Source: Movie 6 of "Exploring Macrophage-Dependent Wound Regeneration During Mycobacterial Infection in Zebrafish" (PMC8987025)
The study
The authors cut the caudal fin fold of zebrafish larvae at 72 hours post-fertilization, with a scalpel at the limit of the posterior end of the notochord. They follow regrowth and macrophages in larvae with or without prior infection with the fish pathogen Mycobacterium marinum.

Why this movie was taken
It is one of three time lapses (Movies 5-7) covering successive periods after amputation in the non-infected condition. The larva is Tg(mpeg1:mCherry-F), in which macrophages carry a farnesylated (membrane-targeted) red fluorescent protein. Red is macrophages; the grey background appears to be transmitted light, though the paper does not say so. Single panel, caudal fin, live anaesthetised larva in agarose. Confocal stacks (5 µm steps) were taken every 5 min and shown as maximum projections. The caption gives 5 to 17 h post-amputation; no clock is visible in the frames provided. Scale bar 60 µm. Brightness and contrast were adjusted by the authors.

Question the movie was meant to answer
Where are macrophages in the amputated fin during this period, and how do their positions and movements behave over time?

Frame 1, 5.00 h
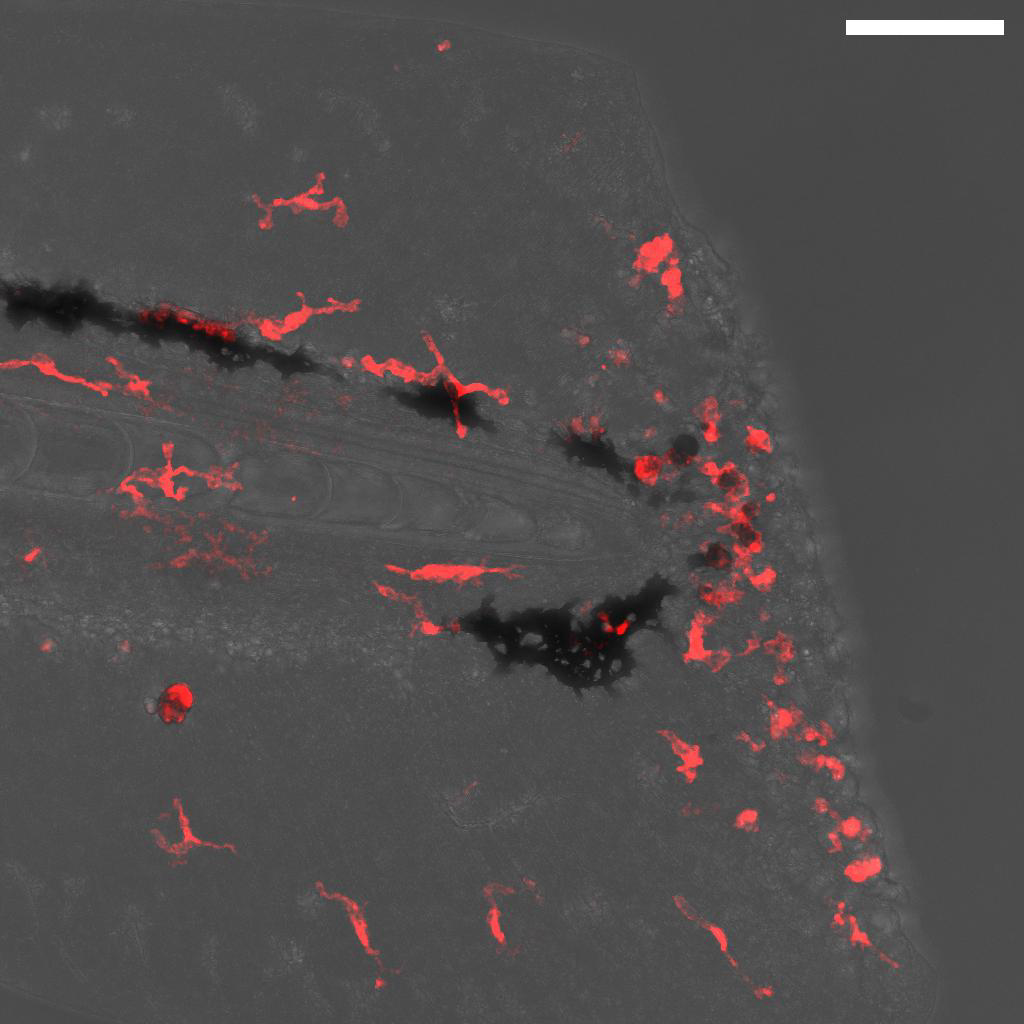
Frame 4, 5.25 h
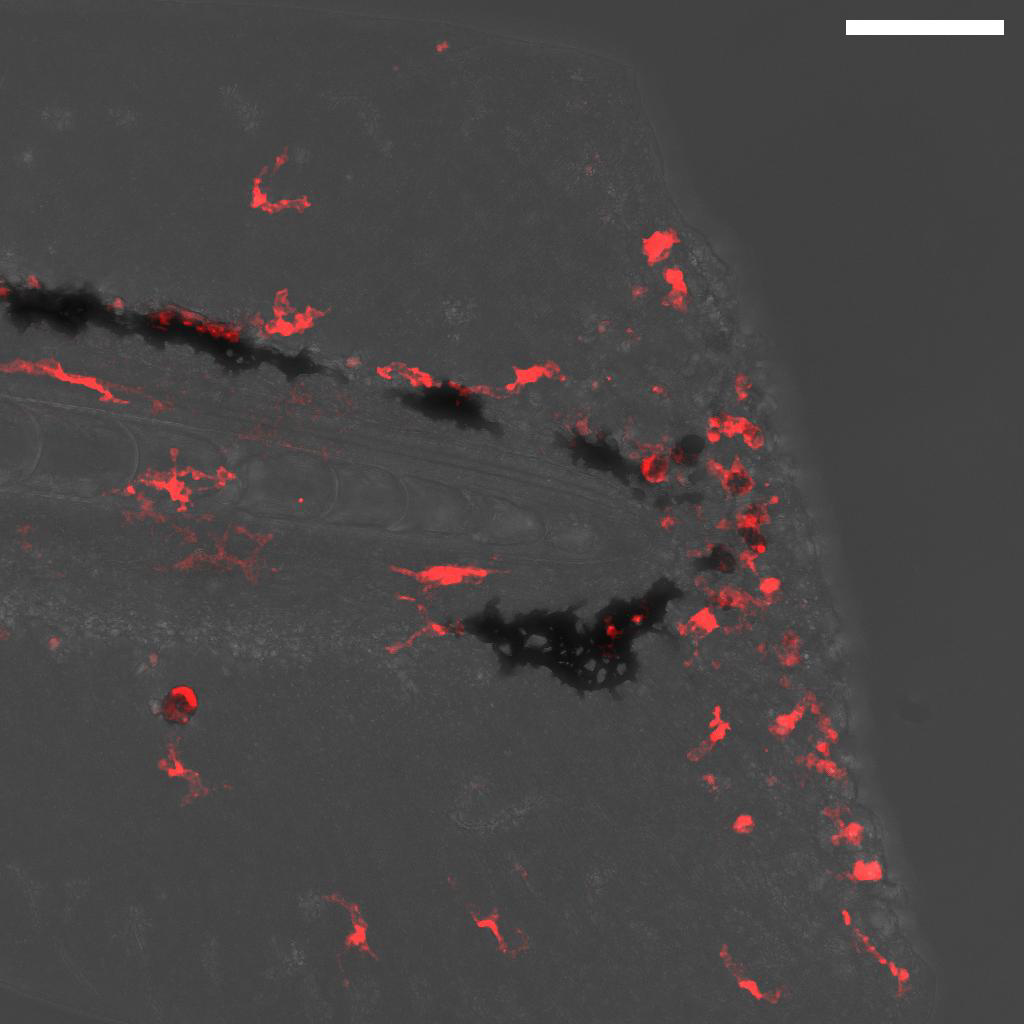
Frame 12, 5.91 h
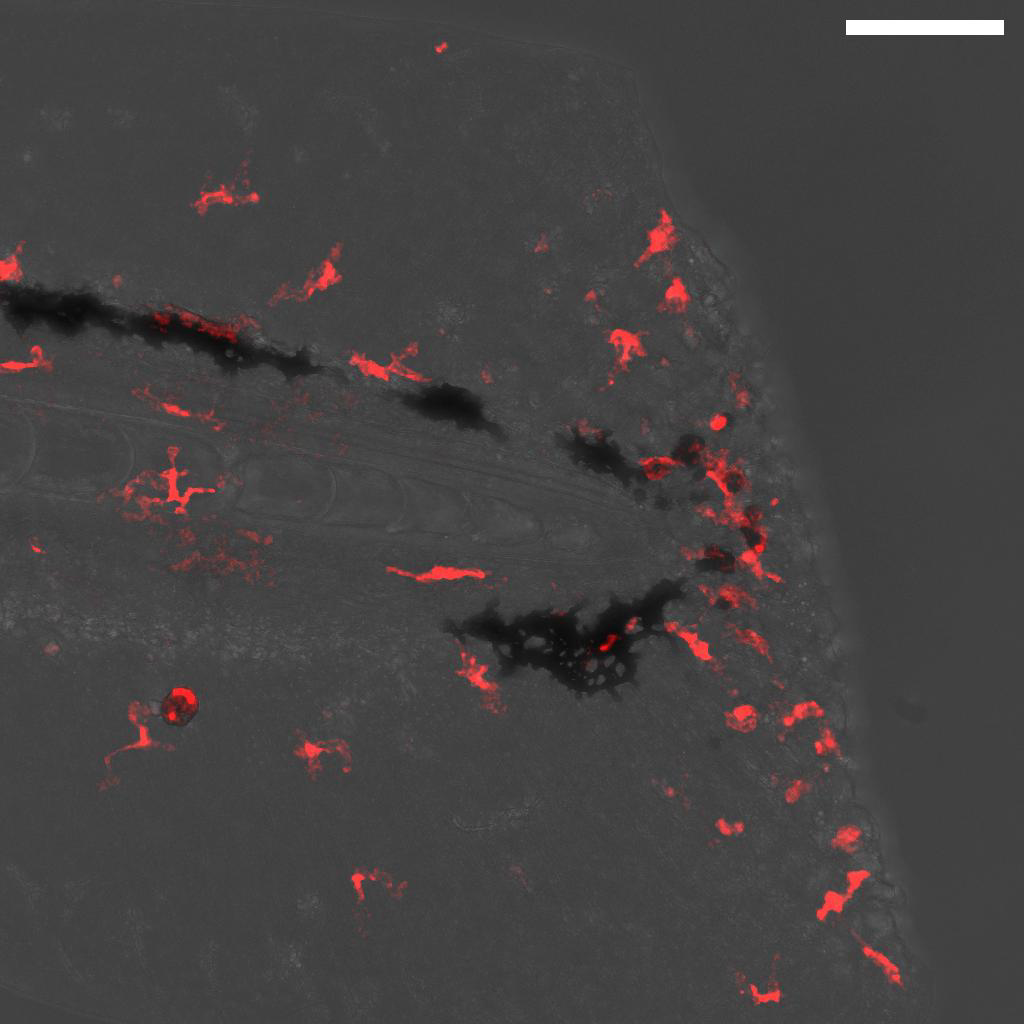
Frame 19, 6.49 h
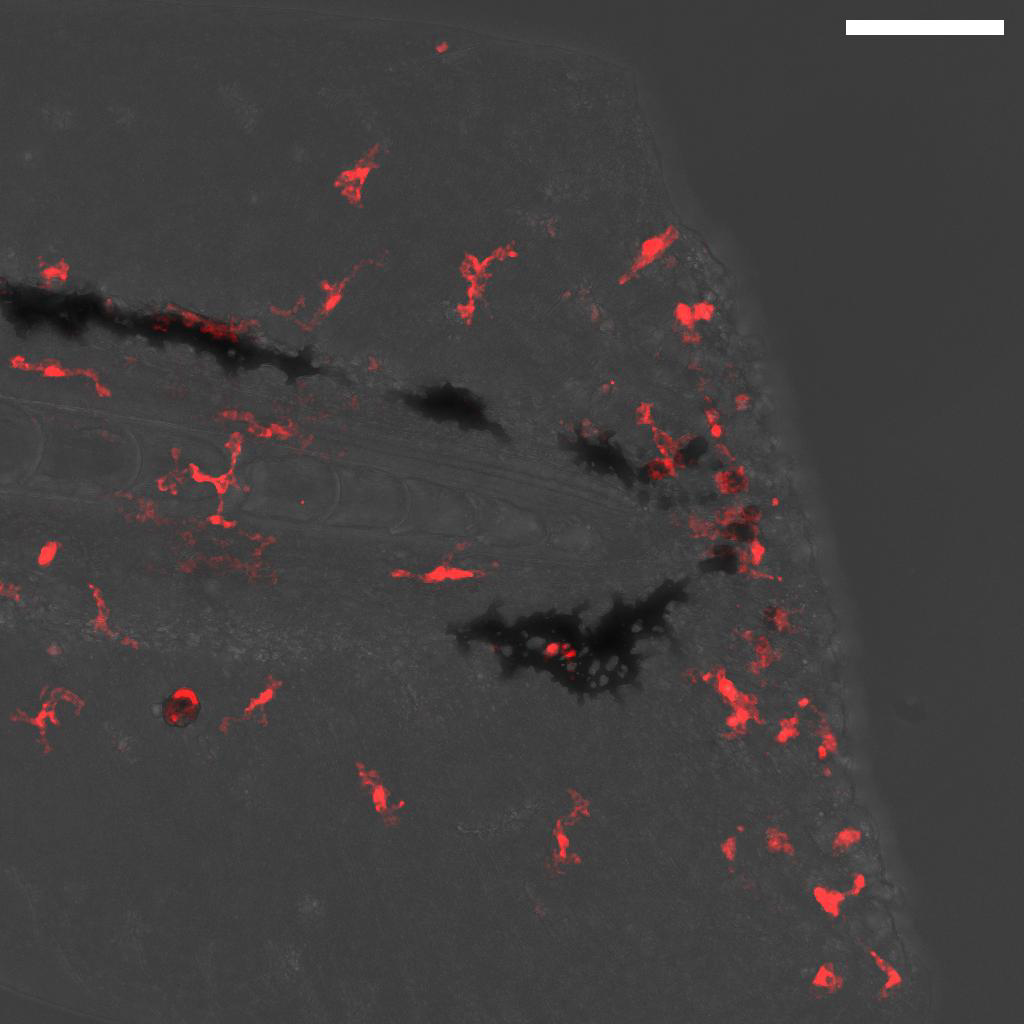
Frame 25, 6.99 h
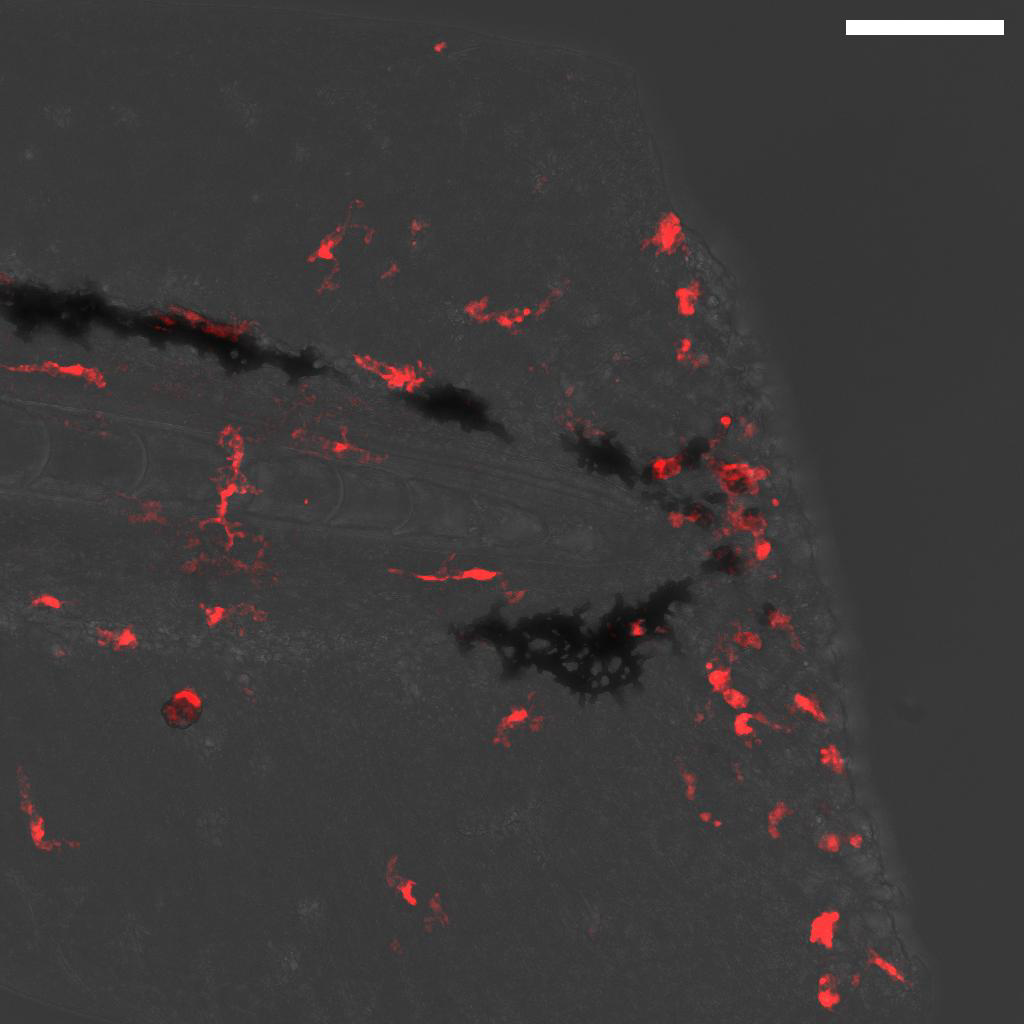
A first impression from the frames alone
Melanophores lengthen toward the wound and the gaps between them become bridged. Seen: the posterior tip of the ventral melanophore moves toward the stump farther than its anterior tip, so the cell looks longer by roughly 15 µm. Fine dark processes appear on its stump side by about 14.9 h. The posterior dorsal melanophore comes to connect with dark bodies at the stump, and a thin dark strand links the more anterior dorsal melanophores from about 10.5 h. Inference: the tissue stretches more strongly near the wound, or the melanophores actively extend toward it, or melanosomes disperse into processes that were already there. This would also remodel the borders that macrophages seem to follow.

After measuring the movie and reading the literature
Black pigment cells bridge gaps near fin cut
In two films of young zebrafish with a cut tail fin, dark arms of neighbouring black pigment cells narrowed three of three measured gaps and closed one of them while the cell bodies stayed the same distance apart; no uncut fish was filmed, so a link to the wound is untested.

No uncut larva was filmed and no membrane label was used, so neither a wound cause nor a mechanism can be tested here. Melanophores move pigment granules inside themselves, so a dark outline need not be the cell edge (established knowledge).

The first reader's bridge is real. The image dims more than twofold, so I normalised each frame. Between the anterior and middle dorsal melanophores the gap stays at background level to about 10.9 h and then darkens to 0.77. Close views show a pale process of the middle cell reaching one on its neighbour at 11-12 h. The bridge is faint and does not pass as continuous at a strict threshold. The next gap narrows from 26 to 8 µm without closing. In Movie 5, a different-looking larva, a gap first widens from 47 to 55 µm and then narrows to 21 µm. In all, 3 of 3 gaps narrowed in two movies and 1 of 3 closed. Movie 7 already starts nearly continuous.

Stretch does not explain this. The cells glide posteriorly by 15-17 µm, but their spacing varies by at most about 2.4 µm in 3 of 3 pairs. Side strips stay near background, though one in Movie 5 drops to 0.94, and edges soften slightly in the bridged gap, so a minor focus effect remains possible.

The 15 µm ventral lengthening is not confirmed. The outline grows by about 5-8 µm and internal landmarks separate by about 1 µm. Fine stump-side processes are visible, as is contact of the posterior dorsal cell with dark bodies, but neither was measured.

Direction is mixed. One gap, the one nearer the wound, extends more toward it; Movie 5 extends slightly more away; the bridge is completed from the away-facing side. Three gaps do not settle this.

Pigmented area rose in 4 of 4 regions. Absorbance rose strongly around two dorsal cells but by only 4-8 percent around two ventral ones, and the main ventral core lightened, which fits dispersion. Projection and neighbouring cells weaken this test. Light-driven dispersion in larvae of this age is known, and normal maturation is also plausible.

The source paper's searched text is silent on melanophores. All six figures were viewed; some show the pigment lines without comment. My searches found no report of this bridging. It is a modest, ordinary-looking observation. Uncut larvae under the same light with a melanophore membrane label would decide it.

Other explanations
1. Tissue stretch: against, spacing varies by at most about 2.4 µm in 3 of 3 pairs. For, dorsal cells glide 15-17 µm and posterior notochord landmarks 12-13 µm, so there is small differential movement; some landmarks matched weakly (NCC 0.57-0.65). As main cause 0.03.
2. Dimming, compression or focus: against, normalised signal, mostly flat side strips and advancing fronts. For, slight softening of edges in the bridged gap and one side strip falling to 0.94. 0.08.
3. Melanosome dispersion from light, dark, anaesthetic or daily rhythm: for, known at this age, fronts on both sides, main ventral core lightened with area up 29%. Against, both dorsal cores did not lighten. 0.5.
4. Normal spreading and melanin production at 3-4 days: for, rising dorsal absorbance; no uncut control. Overlaps with 3. 0.3.
5. Wound-directed extension: for, 1 of 3 gaps and ventral stump-side processes; against, 1 of 3 gaps extends slightly more away and 1 was bridged from the away-facing side. 0.1.
6. Early pigment retraction with recovery: 1 of 1 early movie shows the gap widening from 46.6 to 55.2 µm in frames 4-18; cause untested; overlaps with 3.

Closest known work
Nearest opened: PMC3906139. Same: pigment spreading within existing melanophores of zebrafish at 2-5 days, controlled by light. Differs: no wound, and no bridging of neighbours in the passages read. Left as new: three gaps in two cut larvae with fixed cell spacing, one closing; not shown to be due to the cut.
PMC3527495 (opened, word search): larval fin-fold regeneration time lapse; same tissue movement setting; no melano or pigment match.
PMC6167316 (opened, word search): tail excision, trunk contraction and notochord bead; pigment used as a reference; no melanophore shape result in the passages.
PMC3664566 (opened, no match) and PMC10702362 (opened, no relevant wound passage).
Not opened, abstracts only: PMC9693263 and PMC4764569, PMC8431389: control of melanosome dispersion, and long xanthophore-lineage projections.
From memory and untested: a 2013 report of zebrafish wound hyperpigmentation by pigment cell recruitment; checks did not find it.

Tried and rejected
Tissue stretch (spacing constant in 3 of 3 pairs). Dimming (normalisation and side strips; one strip fell to 0.94). Ventral lengthening of 15 µm (about 5-8 µm of outline at usable thresholds, about 1 µm between landmarks). My own earlier wording that extension has no directional bias was too strong: 1 of 3 gaps favours the wound. My earlier wording that cores do not lighten was also too strong: the main ventral core does. Automatic edges at single thresholds jump in the bridged gap, so timing rests on checks. Effects on macrophage paths were not tested. Movie 1 gave no usable test.

